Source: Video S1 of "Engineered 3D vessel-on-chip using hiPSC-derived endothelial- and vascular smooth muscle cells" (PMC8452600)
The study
The authors mix human iPSC-derived endothelial cells with mural cells (5:1) in a fibrin gel, load the mix into the middle channel of a microfluidic chip with a medium channel on each side, and study the microvascular networks that form.

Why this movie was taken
It is part of the basic description of the chip cultures. Fluorescent tracers were applied under gravity-driven flow. Columns differ in mural cell type: hiPSC-VSMCs (iPSC-derived vascular smooth muscle cells, left), HBVSMCs (primary human brain vascular smooth muscle cells, middle), HBVPs (primary human brain vascular pericytes, right). Top row: agglutinin (endothelial cells, grey) and 10 µm beads (blue). Bottom row: agglutinin (appears magenta, though its label is printed in white) and 70 kDa FITC-dextran (green). Mural cells are not labelled. Scale bars 275 µm. Frame interval, total duration and culture day are not given for this movie; no clock is printed.

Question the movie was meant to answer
Where do the beads and the dextran go over time, and does this differ between the three co-cultures?

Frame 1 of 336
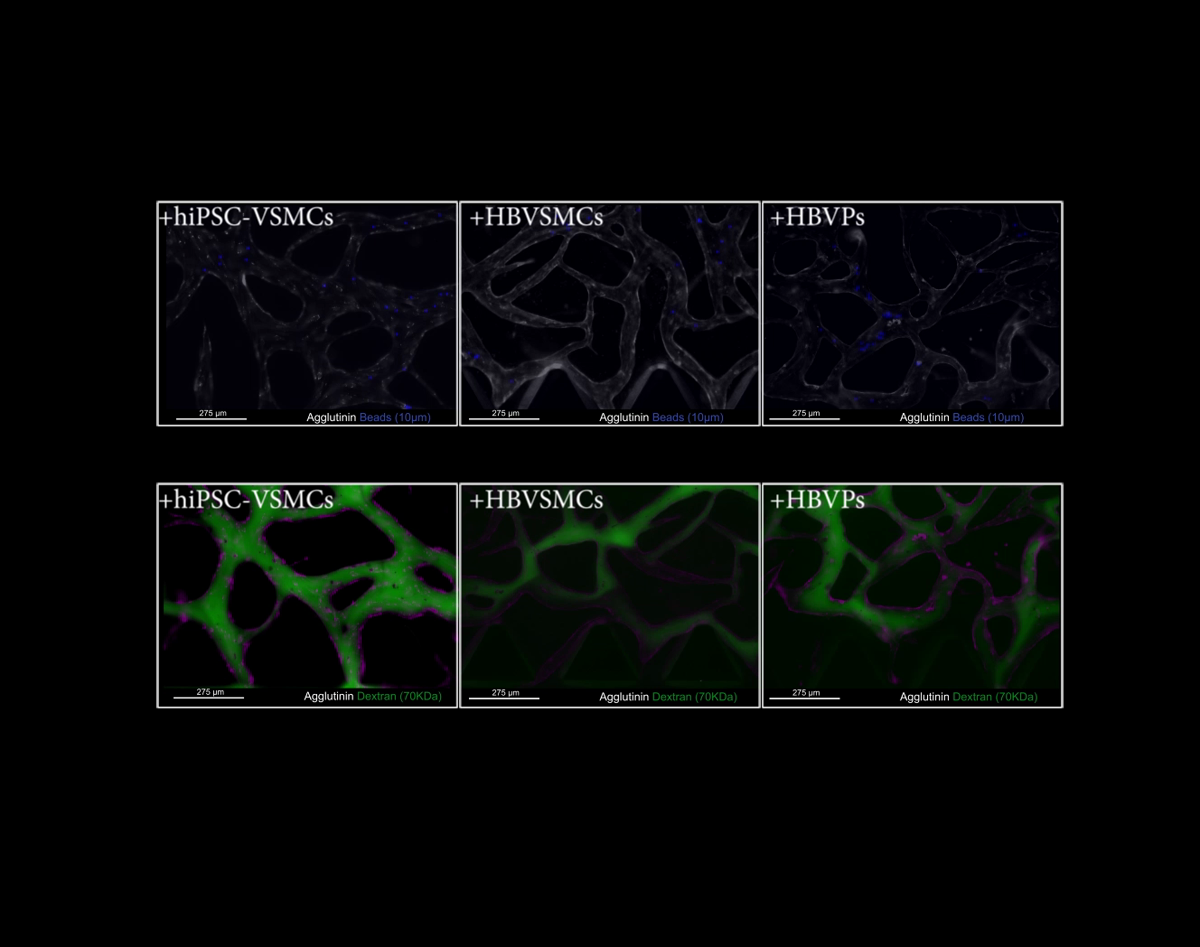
Human iPSC-derived endothelial cells have assembled in fibrin into branching, interconnected tubes. Agglutinin, a lectin that binds sugars on the endothelial surface, marks their walls. The mural cells are unlabelled, so their position and wall contact cannot be judged here. In the HBVSMC culture, vessels run down between the chip's posts, where openings to the medium channel would let a height difference in medium drive flow through the lumens.

The two tracers ask different questions. Beads of 10 µm, about the size of a white blood cell, need a continuous, wide enough lumen; 70 kDa dextran, similar in mass to albumin, shows which segments are perfused and whether the endothelium holds back macromolecules.

Beads already lie within vessels in all three cultures, with clusters near a junction in the HBVP network; one frame cannot tell moving beads from lodged ones. Dextran fills the hiPSC-VSMC vessels almost throughout, while the gel between them stays dark. In the HBVSMC and HBVP networks it is bright in some branches and faint in others that agglutinin still outlines, so filling is probably incomplete, through later arrival or poorer connection. The faint haze in their gel could be early leak or background; later frames should help decide.

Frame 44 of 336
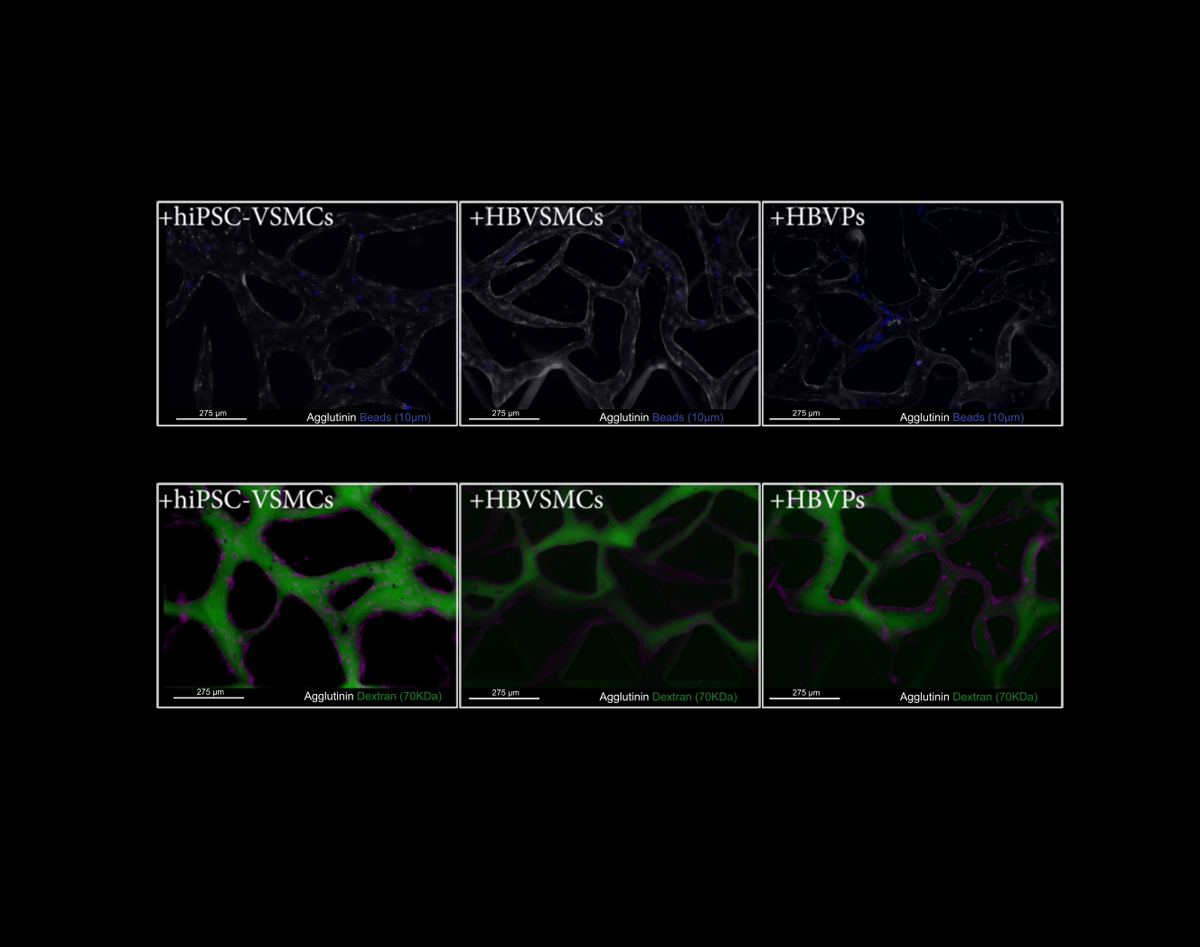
Flow carries beads through open lumens in all three cultures, at very different speeds. In the hiPSC-VSMC network they cover roughly 10 µm per frame. A stream enters from the lower edge and divides around the oval loop: some beads take the right limb and leave at the side of the field, while others climb the left limb. These are therefore two open parallel routes. In the HBVSMC network, one stream runs leftward along the upper vessel and another climbs the hairpin bend farther right. Such steady, shared courses fit pressure-driven flow from the medium height difference.

Three beads in the hiPSC-VSMC network do not move, while others pass them, so they probably stick to the wall. In the HBVP network, beads above the junction creep 25–90 µm toward it, but those in the branch below it advance less than 10 µm. Slow flow or rolling along the wall explains this creep better than firm lodging.

Dextran is still arriving: the faint HBVSMC branches brighten clearly and the faint HBVP ones slightly, while hiPSC-VSMC vessels are already filled. No leak is evident yet.

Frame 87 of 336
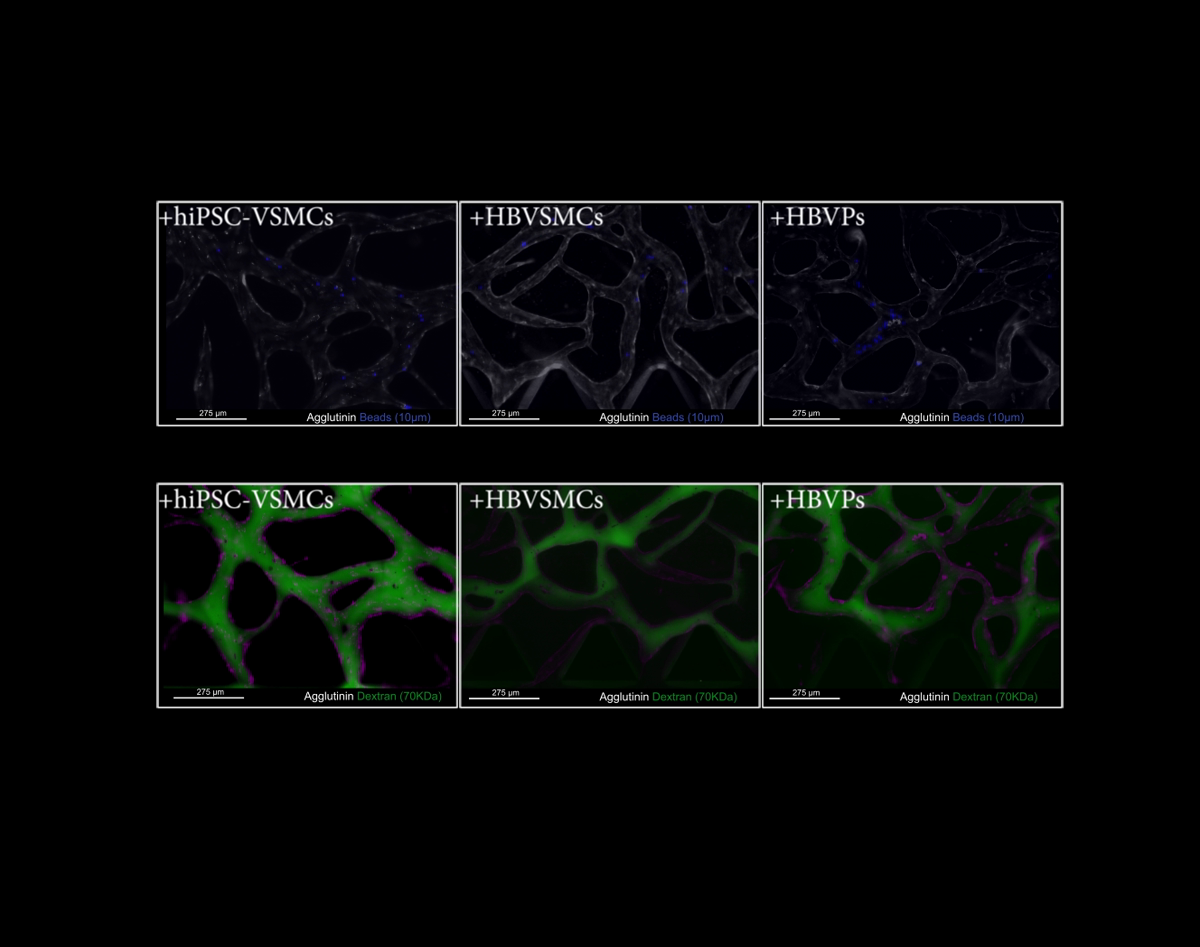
Dextran keeps entering HBVSMC branches that were poorly filled at the start. The lower side of the left-hand loop and the vessel running toward the lower right both strengthen steadily, while the brightest upper vessels change little. The later-filling routes are therefore connected but receive tracer slowly, probably because they are longer or more resistive. The faint HBVP branches brighten more modestly and the hiPSC-VSMC network is essentially full. Beside a thin side branch in the right part of the HBVSMC network, a faint glow begins to reach past the wall; it could be early leak or blur from lumen outside the focal plane.

Beads continue along the same courses. One HBVSMC bead descends about 350 µm down the vessel leading to a gap between the posts. In the hiPSC-VSMC network, beads turn over around the three retained ones.

The HBVP group is not fixed. Beads approach the junction by roughly 30–55 µm and those in the branch below creep 5–20 µm. Flow persists through the group, so the junction is not blocked.

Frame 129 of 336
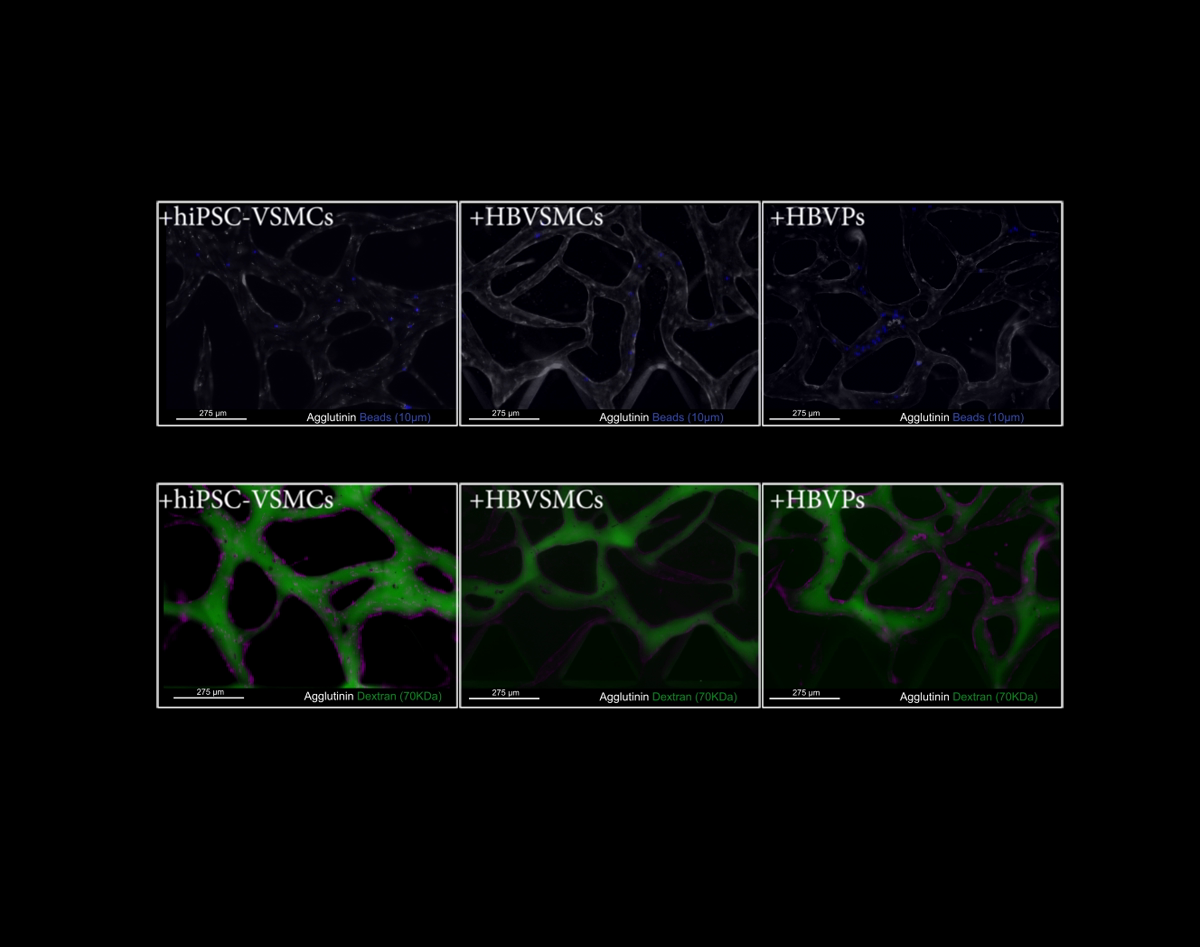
Flow delivers the first bead into the HBVSMC vessel mouth between two posts. It comes down from the vessel above, turns through the mouth and heads leftward toward the next post, about 260 µm in all. The agglutinin wall patterns show that the HBVSMC bead and dextran recordings cover overlapping parts of the same network. This mouth therefore leads into the vessel in which dextran is still strengthening, so bead and macromolecule probably follow one slow supply route.

In the hiPSC-VSMC network, beads still pass on both sides of the oval loop, and the three retained beads stay where they were. One sits in the vessel just below and beside that loop; traffic continues around it, so it does not block the lumen.

HBVP beads go on creeping, about 5–20 µm within the branch below the junction, while another bead joins that branch from a tributary. A few beads enter and cross the upper right branch much faster.

HBVP dextran also rises a little in its faint branches. The glow beside the thin HBVSMC branch strengthens, but elsewhere the gel stays dark.

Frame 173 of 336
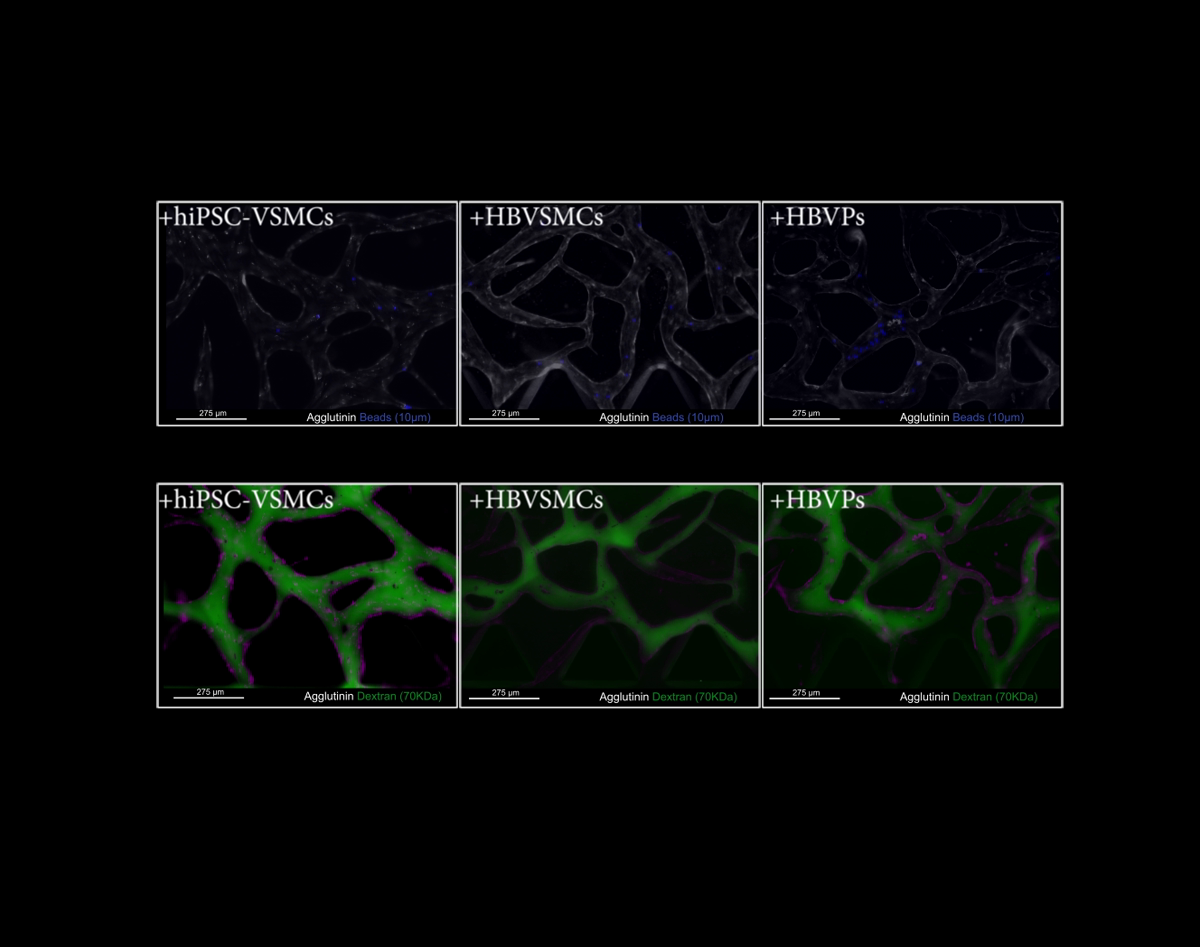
Flow now carries several beads through the HBVSMC vessel mouth. They come down the vessel above and turn leftward, while the first bead of the series rounds the post and advances nearly 200 µm into the neighbouring branch. These beads travel from vessel to vessel, so they do not themselves show exchange with the medium channel.

Dextran continues to rise along the lower side of the left-hand HBVSMC loop and in the vessel running toward the lower right, which supports slow delivery through this lower route. The faint HBVP branches rise too. Beside the thin right-hand HBVSMC branch, the glow both brightens and spreads farther from the wall, whereas the vessel just above it brightens without widening. Focal leak of dextran into the gel is a likely reason, although slow filling of out-of-focus lumen remains possible.

In the hiPSC-VSMC network, the upper left vessels are briefly free of beads while others occupy the central branches, so supply varies from moment to moment. The three retained beads stay put. In the HBVP network, the leading bead creeps out of the branch below the junction into the next segment, and the upper right branch exchanges its beads.

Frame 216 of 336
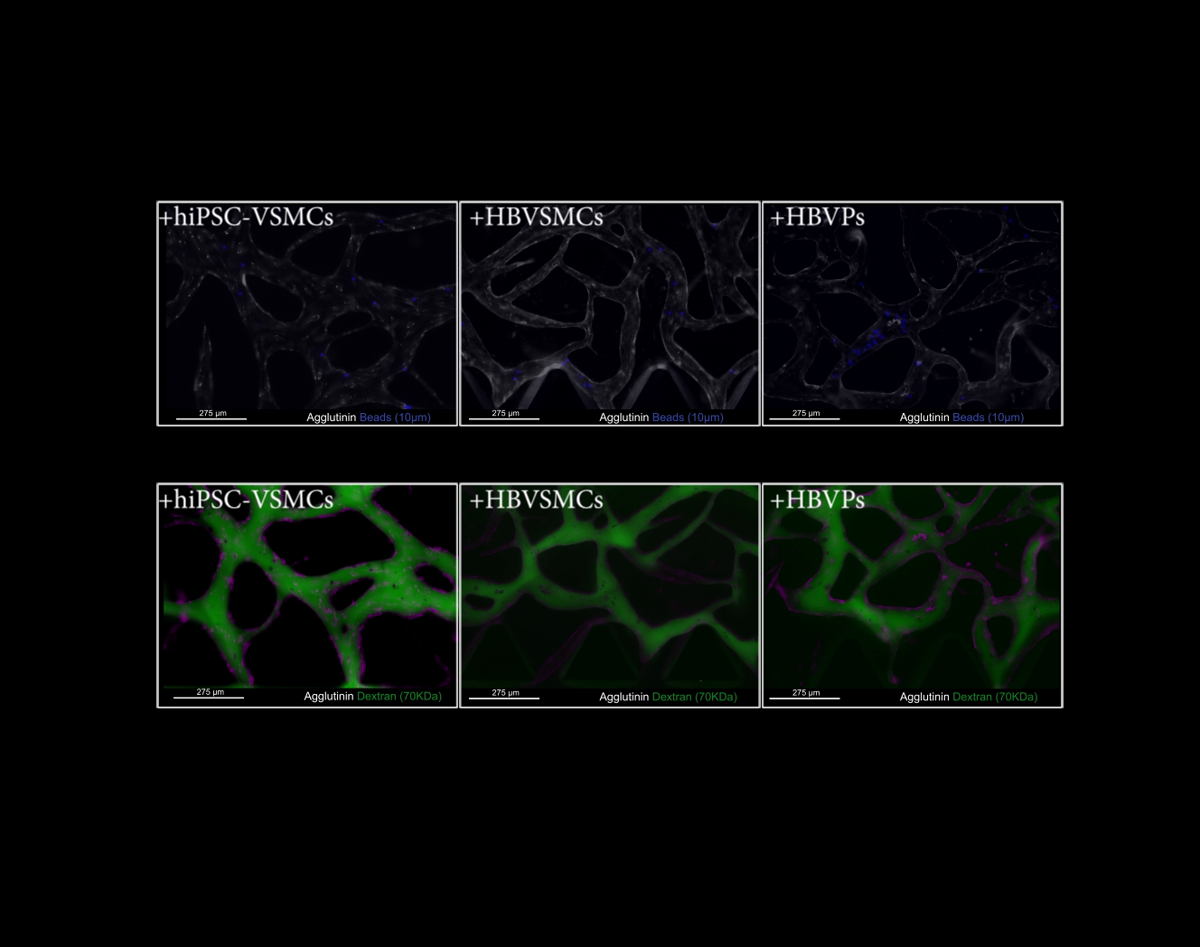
Flow moves a whole batch of beads through the HBVSMC vessel mouth. The group between the two posts drifts fairly steadily leftward, up and around the post, while beads ahead of it move roughly 100 µm the same way into the neighbouring branch. This sustained, shared course fits flow driven by a pressure difference rather than random motion.

In the hiPSC-VSMC network, beads have reappeared in the upper left vessels, so the earlier absence reflected fluctuating supply, not closure. The three retained beads remain fixed. In the HBVP network, most beads below the junction creep only 5–30 µm, but the leading one advances about 90 µm down the left limb of the gel island. Others shift toward the right limb, so the junction divides its slow flow between two outlets. More beads cross the upper right branch.

Dextran still rises in the lower HBVSMC route and, less strongly, in the faint HBVP branches. The glow beside the thin HBVSMC branch extends a little farther into the gel; elsewhere the endothelium shows no clear leak.

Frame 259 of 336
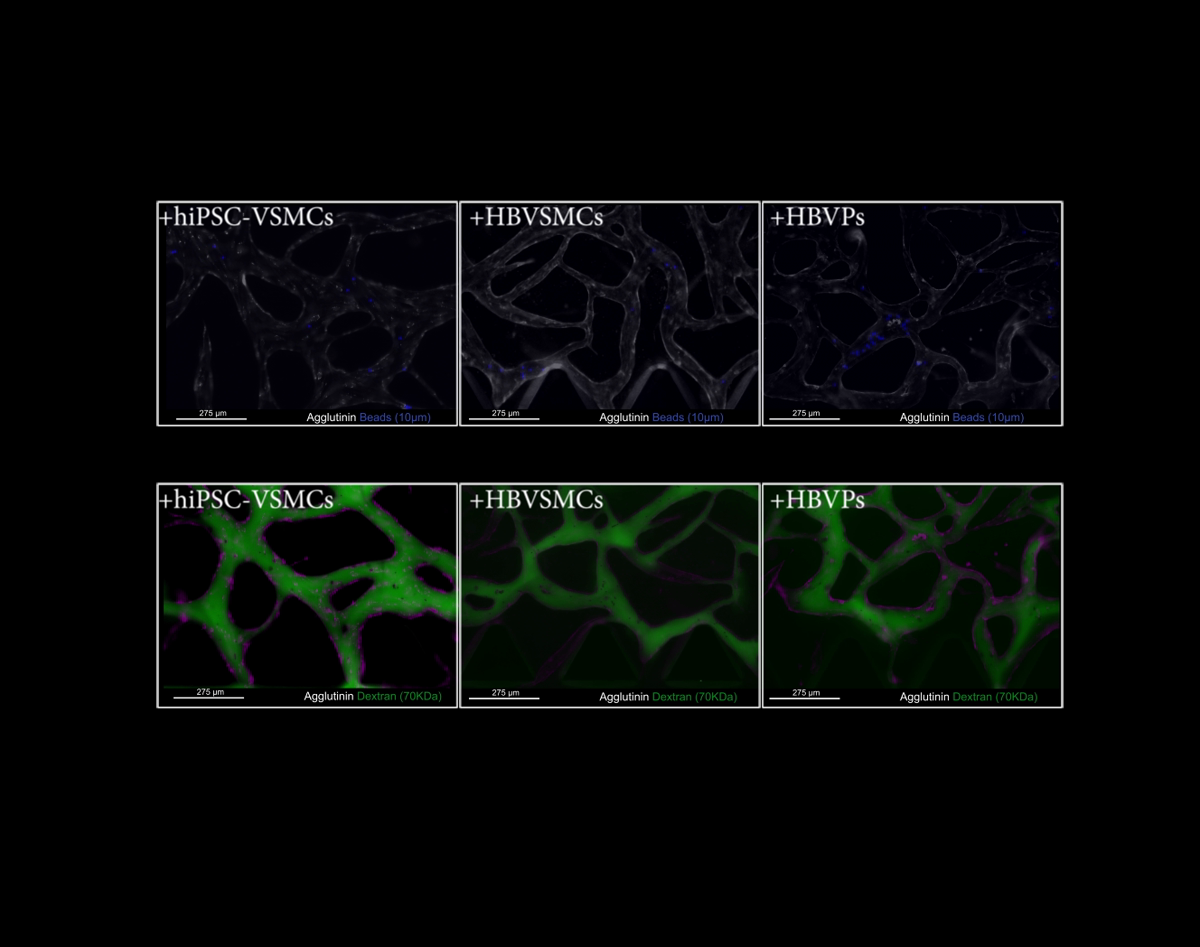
Pressure-driven flow carries one batch of beads out of the HBVSMC vessel mouth, over the post and into the neighbouring branch, without visible reversal. This trailing group covers up to roughly 170 µm, while beads ahead of it advance only about half as far, so the two close up. A likely reason is that the lumen widens past the post: the same volume flow through a larger cross-section moves more slowly, although side branches or position near the wall could also slow the leading beads. Elsewhere in this network two beads come to rest, one in a side vessel near the hairpin bend and one in the next mouth between posts, so retention is not peculiar to the other cultures.

In the hiPSC-VSMC network, beads rearrange around the three retained ones, and dextran in the upper left vessels begins to weaken slightly. HBVP beads keep creeping through the junction into both limbs, which favours slow flow or wall rolling over lodging.

Dextran still rises in the lower HBVSMC route and the faint HBVP branches. The local glow beside the thin HBVSMC branch continues to grow.

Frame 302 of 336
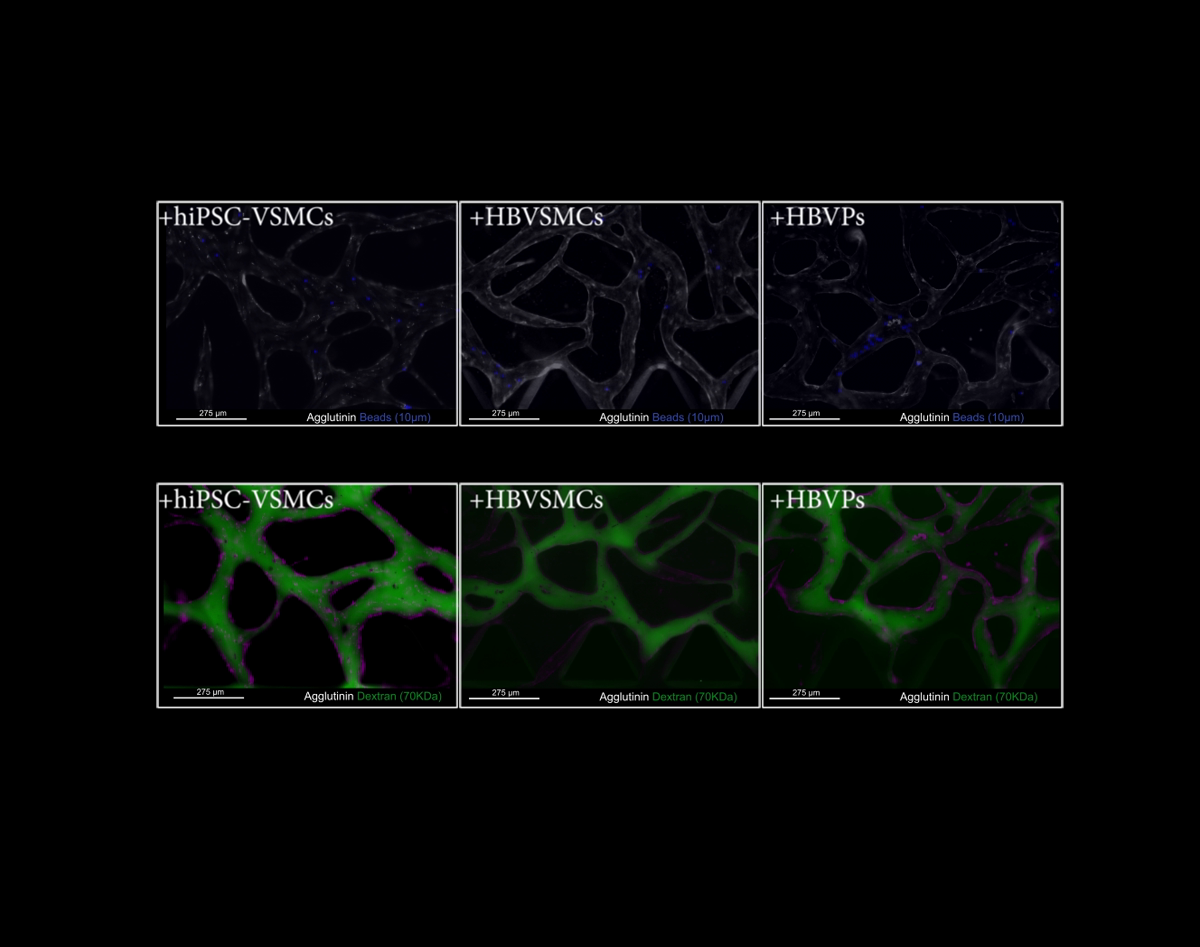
Flow feeds the HBVSMC vessel mouth from inside the network. One bead can be followed down the vessel leading to the gap between the posts, roughly 350 µm in all, and its advance falls to about half as it enters the mouth. The same flow passing through a wider lumen would explain this, as I suggested for the branch beyond the post, although drifting closer to the wall could also slow the bead.

Past the post, the compact group spreads across the broad junction. Beads leading into the onward branch advance about 100 µm, while those toward the next gap between posts advance less than half that. Uneven speeds across the lumen, and perhaps division of flow between outlets, probably disperse them.

In the hiPSC-VSMC network, traffic keeps rearranging around the three retained beads, and dextran in the upper left vessels weakens a little more. HBVP beads still creep below the junction, and one speeds up as it travels almost 90 µm down the right limb. Dextran filling of the HBVSMC and HBVP networks continues but slows. The glow beside the thin HBVSMC branch spreads slightly farther.

